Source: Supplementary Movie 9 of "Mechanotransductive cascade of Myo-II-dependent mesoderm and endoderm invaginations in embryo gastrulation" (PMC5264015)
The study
The authors load cells of living Drosophila embryos with magnetic liposomes and apply controlled forces with tiny magnets. They compare these embryos with unmanipulated and gene-depleted ones, to test whether mechanical strain influences cell shape, myosin and tissue movement around gastrulation.

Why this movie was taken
It is the wild-type reference, to be compared with embryos injected with RNAi against the gene snail, with or without magnetic stimulation. The only label is Spider-GFP (Gilgamesh-GFP, green), which marks cell membranes and so outlines the cells; myosin is not shown. The paper describes imaging the ventral side (mesoderm) by spinning-disc microscopy, in embryos not flattened against the coverslip. The operator often re-centred the image, so sudden shifts of the field may not be biological. Single panel, 90 frames, 780 s in total (roughly 9 s per frame if evenly spaced; interval not stated). No clock or scale bar is visible in the first and last frames.

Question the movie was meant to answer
How do the outlines and arrangement of ventral cells change over time, if at all, in an unmanipulated wild-type embryo?

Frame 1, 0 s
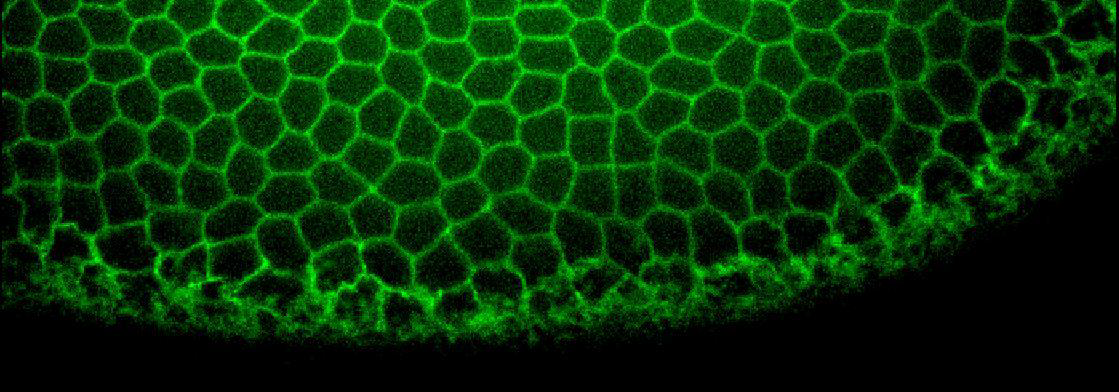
The sheet is the blastoderm epithelium of a living fly embryo: one layer of cells formed when membrane grew down between the nuclei of the syncytium. Spider-GFP marks their membranes. In other work, Twist and Snail specify the ventral cells as mesoderm. Snail-dependent apical myosin pulses then begin, and Twist-dependent Fog and Rho signalling helps stabilise medio-apical myosin, which pulls on adherens junctions so that the cell apices shrink and the tissue folds inward as the ventral furrow. This wild-type embryo is the reference for asking how much of that sequence needs Snail, and whether imposed strain can substitute.

At present the epithelium looks continuous and unfolded. Cells are polygons of broadly similar size, mostly meeting at three-way junctions, with no band of small or stretched apices and no furrow, so strong collective constriction has not visibly begun in this plane. Toward the embryo's curved margin, outlines give way to a ruffled membrane mesh, probably microvillus-like apical folds grazed by the optical section, so the inner cells are cut somewhat below their tips. Early apical constriction could therefore be missed there. Membranes alone cannot show which cells are mesoderm or whether myosin is already active.

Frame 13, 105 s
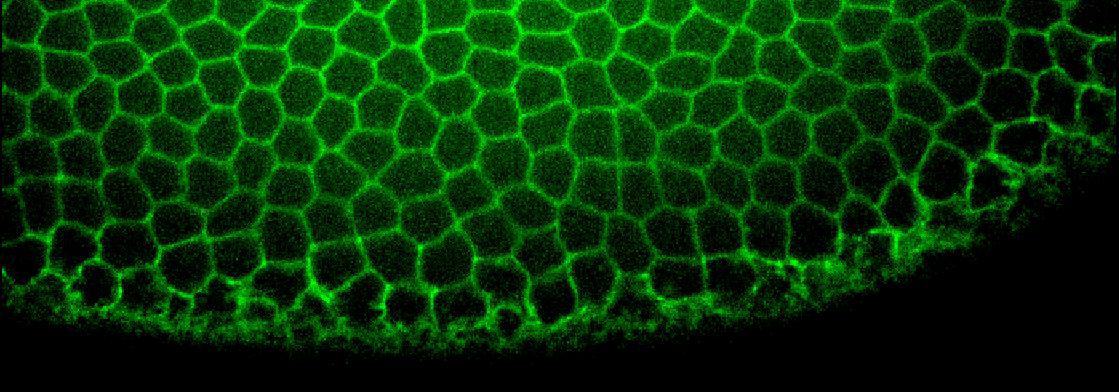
The ventral epithelium is holding its shape: most cells keep their neighbours, polygonal outlines and roughly their size through these 105 s, with no lasting cluster of shrinking or stretching apices and no furrow. Any myosin pulses already under way are either too weak to deform cells at this level or act above it.

The steady change is at the curved margin, where the ruffled mesh thins and closed, rounded outlines of the outermost cells emerge from it. One reading is that these cells are using up or flattening their folded apical membrane; in other work, microvillar folds are lost as cellularization finishes, and ventral apices flatten before they constrict. However, the section may simply now cut slightly deeper into these cells as the embryo or focus shifts; the embryo's lower edge lies slightly farther out, which favours this. The small cells near the margin therefore cannot be taken as constricting, since the section meets the curved surface obliquely there.

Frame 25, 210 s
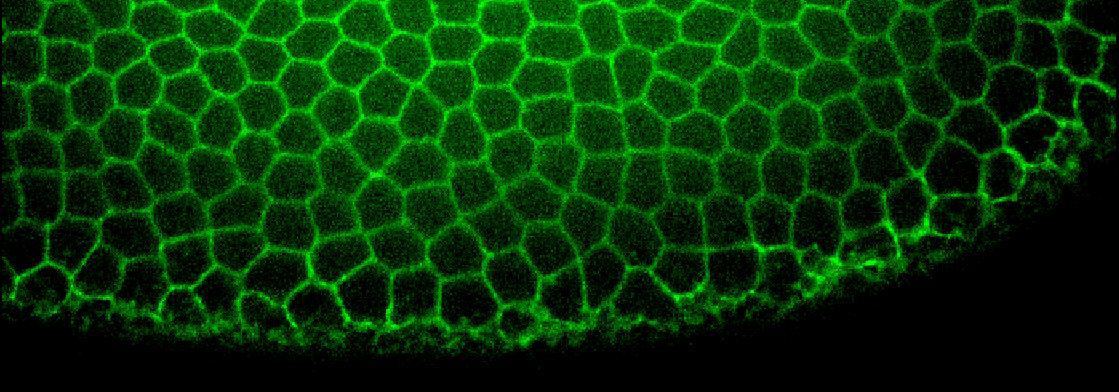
The ventral epithelium is still mechanically quiet at this level: inner cells keep their neighbours, and small changes in their outlines do not build into a band of shrinking apices, stretched neighbours or a furrow. Now 210 s in, collective constriction has not visibly begun here, although weaker pulses above the section remain possible. The scattered near-four-way contacts look more like ordinary packing than the start of cell rearrangement.

The whole sheet slides away from the curved margin by about a fifth of a cell, nearly equally in every row, while the embryo's edge barely moves. Outermost cells are therefore carried from the steep margin toward flatter surface, where they gain clearer, closed outlines; beside one bright junction, a small marginal cell becomes slightly larger and better bounded, the opposite of sustained constriction. Such uniform movement fits a slight roll or passive drift of the sheet better than contraction, which should move neighbouring rows by different amounts. Some flattening or loss of folded apical membrane could add to the clearing, but Spider-GFP outlines alone cannot separate the two.

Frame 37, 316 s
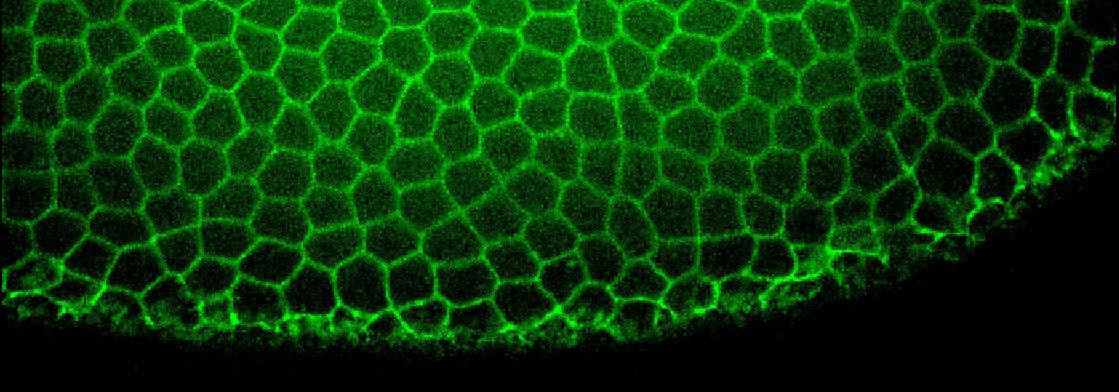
The cells nearest the curved margin begin to converge and shorten, while the deeper ventral epithelium stays quiet. From 210 to 316 s the outermost two rows that can be followed lose roughly a tenth of their area, mainly by becoming shorter toward the edge, and move inward by about a third of a cell. Deeper rows move only about a tenth of a cell and keep their areas and neighbours. A rigid roll would move steep marginal cells least and widen them, so this difference suggests a first weak contraction, though no furrow or strongly stretched flank is visible and changing depth still affects these profiles.

The earlier clearing at the margin has also partly reversed. One small outer cell has a dark, sharply bounded interior until about 280 s, then fills with Spider-GFP haze by 298 to 316 s, as does a patch between it and the next cell. The section now probably grazes folded apical membrane there, either because the apex dips or because its surface is gathering.

My earlier suggestion that marginal cells were losing folded membrane is therefore weakened.

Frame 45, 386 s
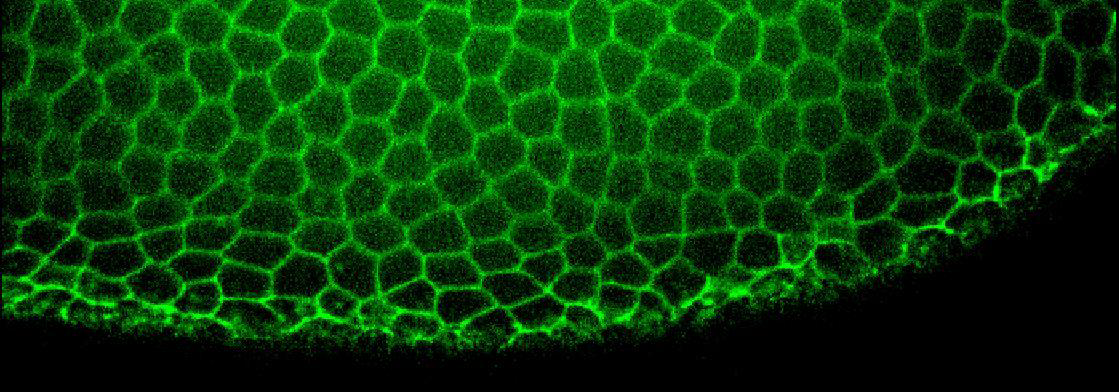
The shortening near the curved margin is now plainly coordinated across the nearest cell rows. From 316 to 386 s these rows lose about a tenth of their area and of their height toward the edge while nearly keeping their width, so cells become relatively long parallel to the edge, most clearly on the left. Deeper cells stay rounded and broadly keep their areas.

The rows also begin to converge. Marginal cells move inward by about a third of a cell, and further narrow outlines enter behind them from beyond the edge, while deeper rows creep slightly toward the margin. A roll would carry all rows the same way, so early mesoderm constriction is the better reading. In other work, tension along the embryo's long axis makes constricting cells narrow mainly across it (PMC7054018). The sheet also slides slightly leftward along the axis, faster toward the right, so it is starting to shorten along that axis too. The force itself is not shown, and no furrow is visible.

The small haze-filled marginal cell stays hazy but gains a clearer outline, while its outer neighbour opens into a dark, rounded profile, so apices are not simply shrinking everywhere along the edge.

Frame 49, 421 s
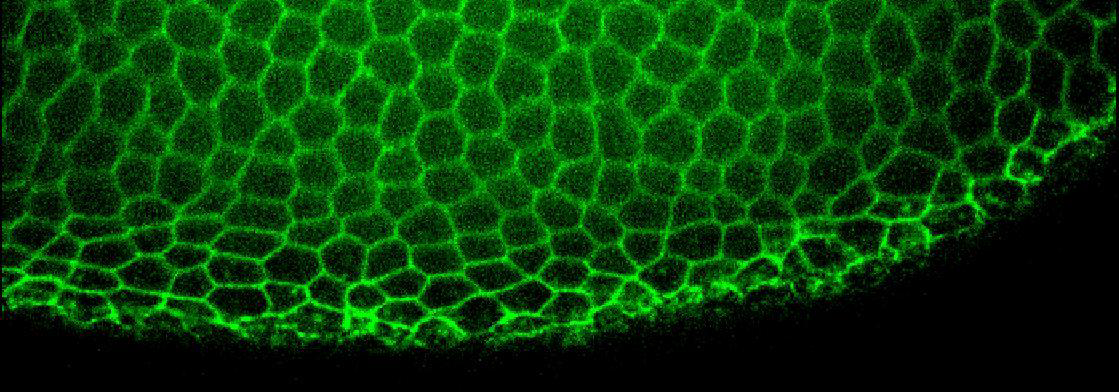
The cells nearest the curved margin are now losing area as well as changing shape, and the change involves more cells toward the right. Between 386 and 421 s the most affected rows lose nearly a quarter of their area and the rows beside them about a tenth, mostly through shortening toward the edge; the deepest cells remain rounded and keep their areas. On the right, one already elongated cell thins further between 386 and 412 s and gains Spider-GFP haze and puncta. The zigzag boundary on its outer side straightens into a nearly continuous line.

Persistence makes a brief pulse unlikely. Outer rows move inward by about a quarter of a cell while deeper rows move toward them, so the tissue converges on a line inside the margin; a roll or uniform focus change would not produce opposite movements. Constricting mesoderm would, and tension could straighten junctions while apical membrane wrinkles as its area falls. An outermost cell gaining clearer side walls suggests that local depth is changing too. The leftward slide continues, still faster on the right. No furrow is visible, and myosin is not shown.

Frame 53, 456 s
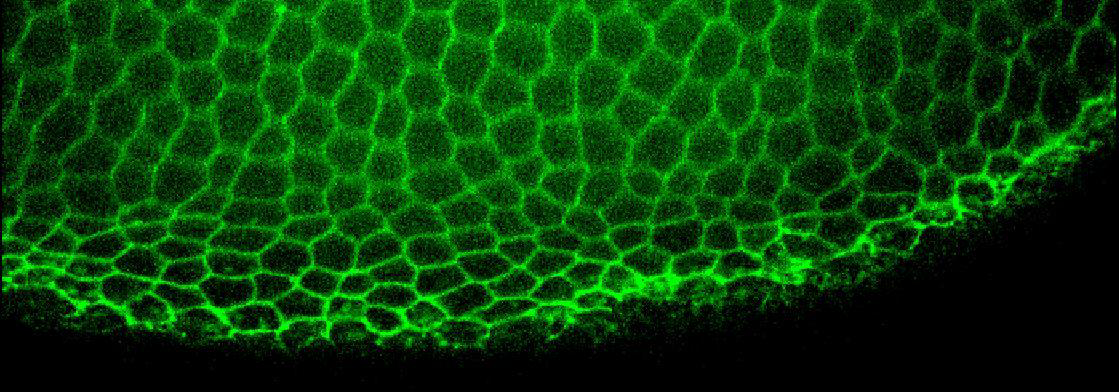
The ventral cells keep constricting, and the deformation reaches farther right and deeper into the sheet. Between 421 and 456 s several rows lose about a fifth of their area while nearly keeping their width and neighbours, including rows that had so far changed little. They shrink without visible intercalation. Only the deepest cells keep their areas. Those cells are carried toward the margin by about a fifth of a cell while outer rows move inward by slightly more, so tissue is converging from both sides.

From about 438 s, Spider-GFP-rich membrane gathers into a dense patch among the outermost cells beside the middle of the edge, and by 456 s bright membrane also hugs the edge farther right, with faint haze outside it. Constricting apices would crowd surplus membrane this way, and persistence over several frames makes flicker unlikely. On the left, outer cells instead show clearer closed outlines, so the response differs along the edge. Opposing movement and falling area make roll alone a poor explanation, and mesoderm constriction is now likely, though no furrow is resolved.

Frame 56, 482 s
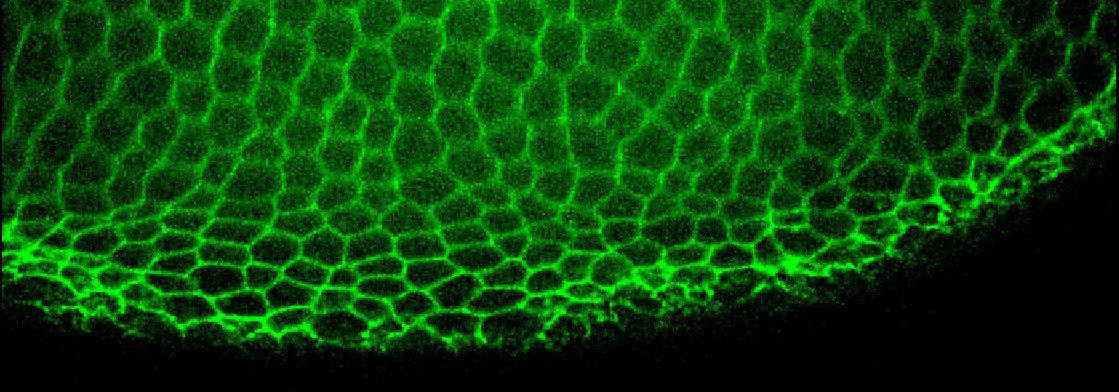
Apical constriction is deepening: the central rows that could be followed now keep only about half to two thirds of the area they had at 316 s. On the far left, two or three neighbouring outer cells that had dark, closed outlines at 456 s become progressively smaller by 482 s, filling with Spider-GFP haze as their junctions brighten and draw together. This is what apical shrinkage should do: the membrane area stays while the apex narrows, so it wrinkles into the section. The hazy, slit-like cells beside them stay tightly packed, while only the deepest cells broadly keep their areas.

Deeper and outer rows still move toward each other, each by about a fifth of a cell, so the slits mark a line of convergence rather than the rim of a rolling surface. Just outside them, a larger dark profile becomes outlined by 473 s. It could be a broader, less constricted cell or a gap beside the tissue. Local focus differences remain possible.

The clear outer outlines I noted on the left at 456 s did not last. Toward the middle, folded membrane spreads outward into a ragged fringe. No furrow is resolved.

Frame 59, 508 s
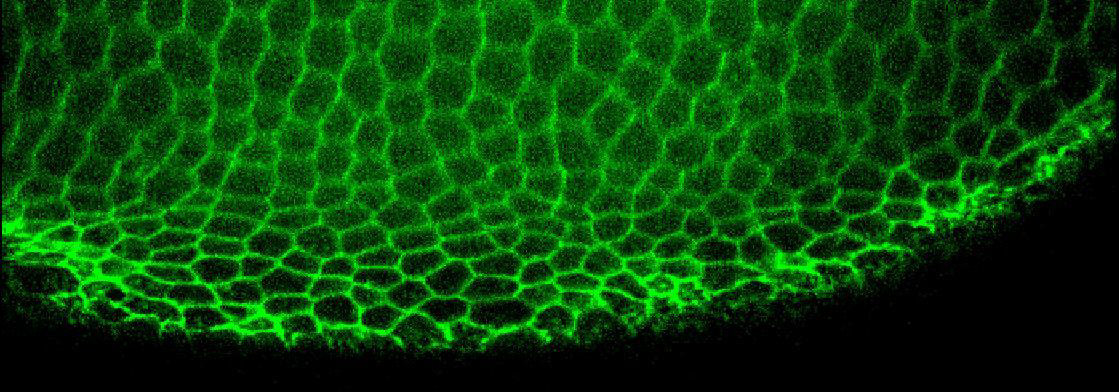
Apical constriction appears to be tightening and spreading along the margin. On the far left, the slit-like cells are pressed into a thinner, brighter strip, which now reaches about one cell farther toward the middle. Two neighbours there had recognisable interiors at 482 s; they narrow and fill with Spider-GFP haze by 508 s, as expected if junctions draw together and surplus apical membrane wrinkles.

The change is gradual over successive frames, so a single myosin pulse is a poor explanation. Cells just inside keep open outlines but are not unaffected: they become about a sixth shorter toward the strip. Rows on its two sides keep moving toward each other, which supports local contraction, probably of mesoderm, over foreshortening alone. The dark profile just outside stays open. The strip could also be the start of a fold, but no facing walls or inward-moving cells are resolved.

Elsewhere progress is uneven: tiny, bright-bordered profiles cluster right of the middle, while some outermost cells at the middle and right gain clearer outlines, so local depth probably also varies. Cells keep their neighbours. The leftward slide has almost stopped on the left but continues on the right, so the band is shortening along the axis.

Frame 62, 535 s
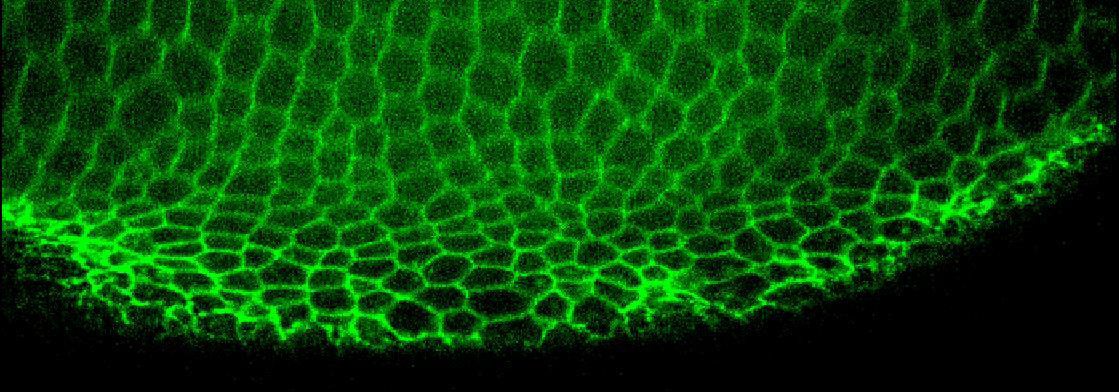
Contraction along the margin is concentrating into compact foci. On the far left, the slit-like cells and the neighbours beside them press together until several interiors can no longer be separated, and their junctions merge into a dense Spider-GFP-rich knot. At its far end the strip shifts inward by a fraction of a cell, together with the outer rows, while deeper cells move about a fifth of a cell the opposite way, so the nearest cells become flatter between them. Apical constriction would pack membrane this way, and the inward shift may be the first bending of the sheet; opposite movements argue against a roll.

The dark profile outside the strip loses its outline, which favours a gap or recess beside the tissue over a broad, less constricted cell.

Right of the middle, the tiny profiles converge into a second bright knot, with junctions radiating from it as if pulled. Between the foci, outermost cells gain dark, closed outlines, so contraction or imaging depth is uneven. No open furrow is resolved.

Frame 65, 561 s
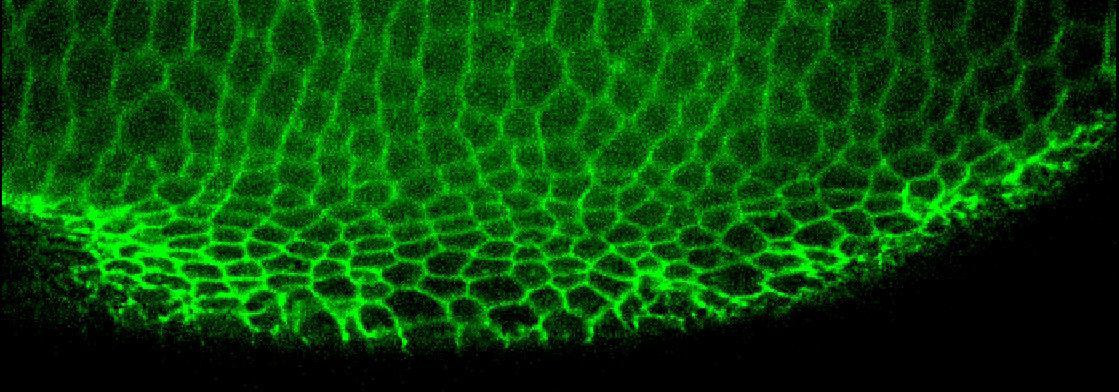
The contracting strip on the far left is holding, and the sheet beside it may be starting to bend inward. The knot stays dense, while just outside it cells long parallel to the edge gain closed, dark outlines by 552 to 561 s. Next to them, the dark recess extends a little into the tissue, with only faint membrane streaks inside. That could be an early furrow groove as apices sink below the section, though no facing walls are resolved.

Deeper cells move toward the strip by about a fifth of a cell and outer rows move inward by as much or more, while the embryo's edge stays nearly fixed. Re-centring or a roll would shift both sides the same way, so constricting mesoderm is probably pulling in its neighbours from both flanks. Along the axis, too, the left end drifts toward the middle while the right end still moves left, so the band is shortening.

The second knot, right of the middle, loosens into separate profiles, so my reading of it as a concentrating contraction focus is weakened; it may have been a passing pulse or a change in depth.

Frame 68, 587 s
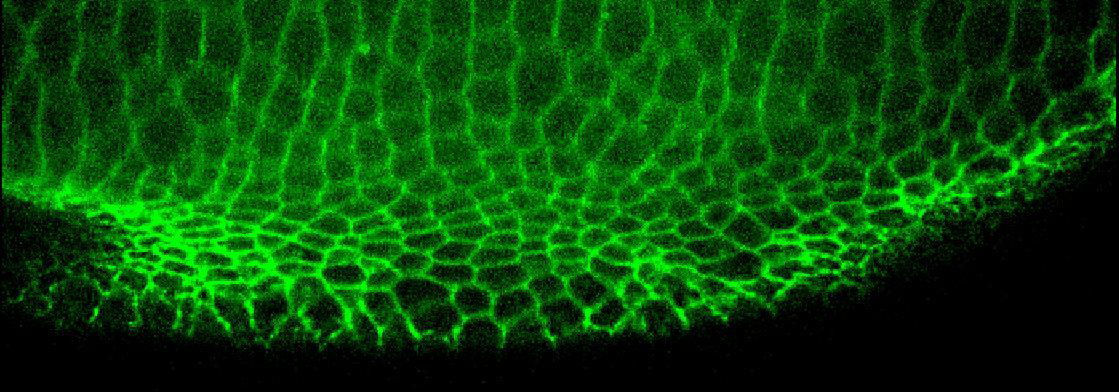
The ventral furrow is probably now forming: the sheet appears to be folding inward on the far left, where the dark recess has gained an opposite side. From 570 to 578 s, Spider-GFP puncta and streaks appear beyond the recess, and by 587 s they have become partial outlines of a row of broader cells, with side walls running out to the embryo's edge. A dark trough between two cell-lined flanks is what is expected when constricted apices sink below the section and draw both sides together. A roll could expose the far row, but would not readily explain the trough.

The trough's inner end advances about a cell length toward the middle, more than the deeper cells shift, into the densely packed slit-like strip. Cells ahead of it flatten further, so constriction seems to precede folding along the axis. The leftward slide has now reversed over most of the field: left-hand cells on both flanks move about a third of a cell toward the middle while right-hand cells scarcely move, so the band is still being compressed along its length. The trough's floor and depth remain unseen.

The knot right of the middle is compact again, so I dismissed it too readily as a passing pulse; no trough opens there.

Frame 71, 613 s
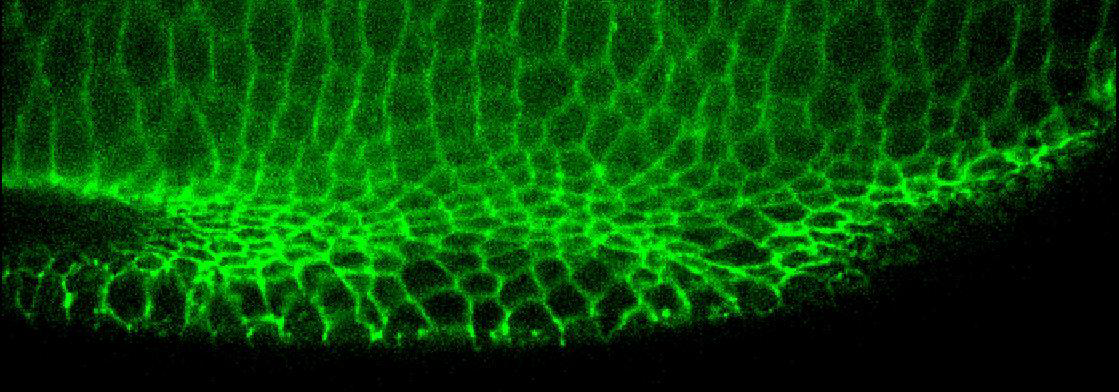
The ventral furrow is now clearly forming on the left: a dark trough lies between a continuous, Spider-GFP-rich inner lip and an outer row of broad cells whose partial outlines close by 605 to 613 s. Two intact flanks around a gap make roll alone a poor explanation, although the floor remains out of view.

The trough's tip extends only slightly toward the middle. There, slit-like apices thin and fade into it row by row, as expected if constricted cells sink below the section. Ahead of it, middle cells flatten and brighten, nearly joining the left strip to the knot right of the middle; beyond that, a large open cell narrows to a slit. My separate foci were therefore probably early parts of one contractile band.

Cells behind the inner lip are long toward the furrow, while the outer flank stays broad. Constricting mesoderm is probably pulling on its neighbours, but these cells may also be cut obliquely, and myosin is not shown.

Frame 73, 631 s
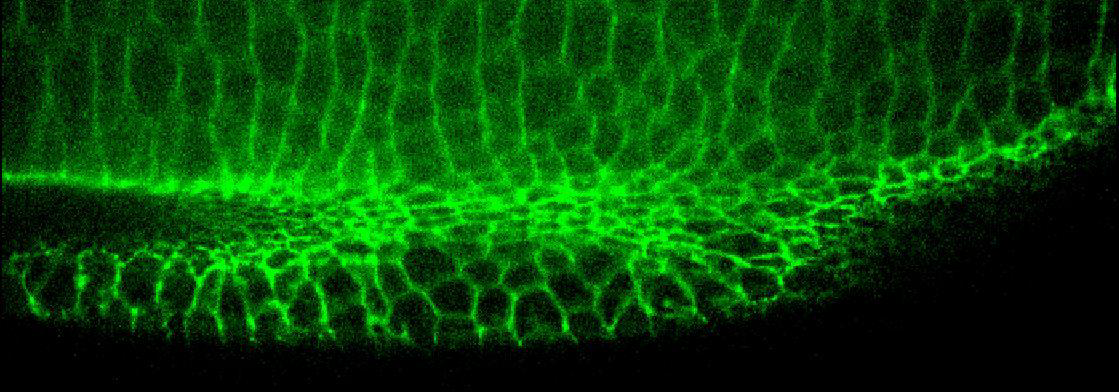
The furrow is extending along the embryo's axis faster than before: in 18 s the trough's tip advances about two cell lengths toward the middle. Slit-like apices ahead of it dim and lose their outlines row by row, leaving faint parallel streaks, while the inner lip straightens into one sharp Spider-GFP-rich line. Meanwhile deeper cells and the outer flank each move about a quarter of a cell toward the lip, with the embryo's edge fixed. This continued convergence fits constricted apices sinking below the section and drawing both flanks after them, though the floor remains unseen.

Toward the middle, several rows compress into flat, bright profiles that now join the left strip to the right knot, which supports a single contractile band, with folding trailing constriction. Polygons just inside this band give way to long side walls running into it. They are probably being drawn toward the furrow, but steeper, more oblique sectioning of a bending sheet would also lengthen their profiles.

The outer flank cells stay broad, and those beside the trough close with rounded ends facing it, consistent with a non-constricting shoulder curving inward. Farther right, no trough has opened.

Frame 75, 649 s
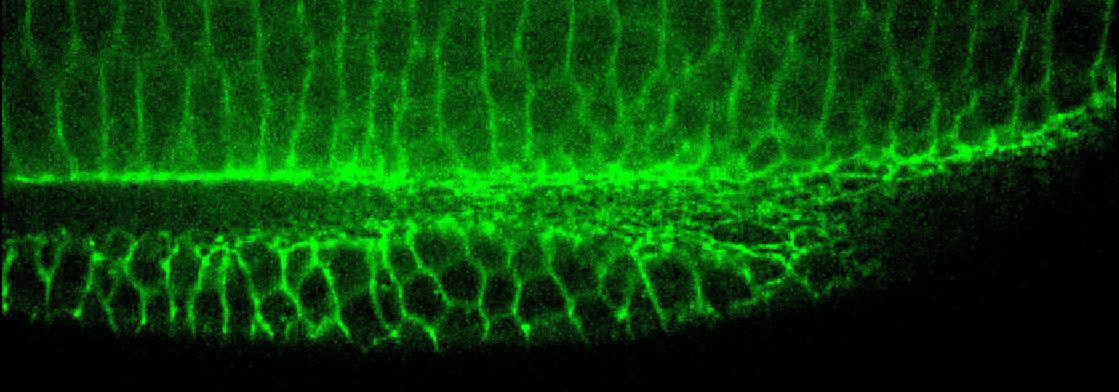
Invagination is accelerating: the mesoderm now sinks across much of the band almost together, rather than row by row. The clear trough advances about three to four cell widths toward the middle. Beyond it, flat bright apices still join the left strip to the right knot at 640 s, but by 649 s most have faded into puncta and haze. The inner lip extends with them as a sharp Spider-GFP-rich line past the middle. In other work, slow constriction likewise gives way to rapid infolding.

The outer flank's inner border moves toward the lip, so the trough narrows slightly on the left, and its cells lengthen toward the furrow without visible intercalation. They are probably being drawn in as the sheet bends, though oblique sectioning also lengthens profiles.

The right knot now also dims, with only a few slits and one elongated cell still outlined. Farther right, marginal cells flatten into a nearly continuous line, so constriction may be spreading there, or the surface tilting. The trough floor and myosin remain unseen.

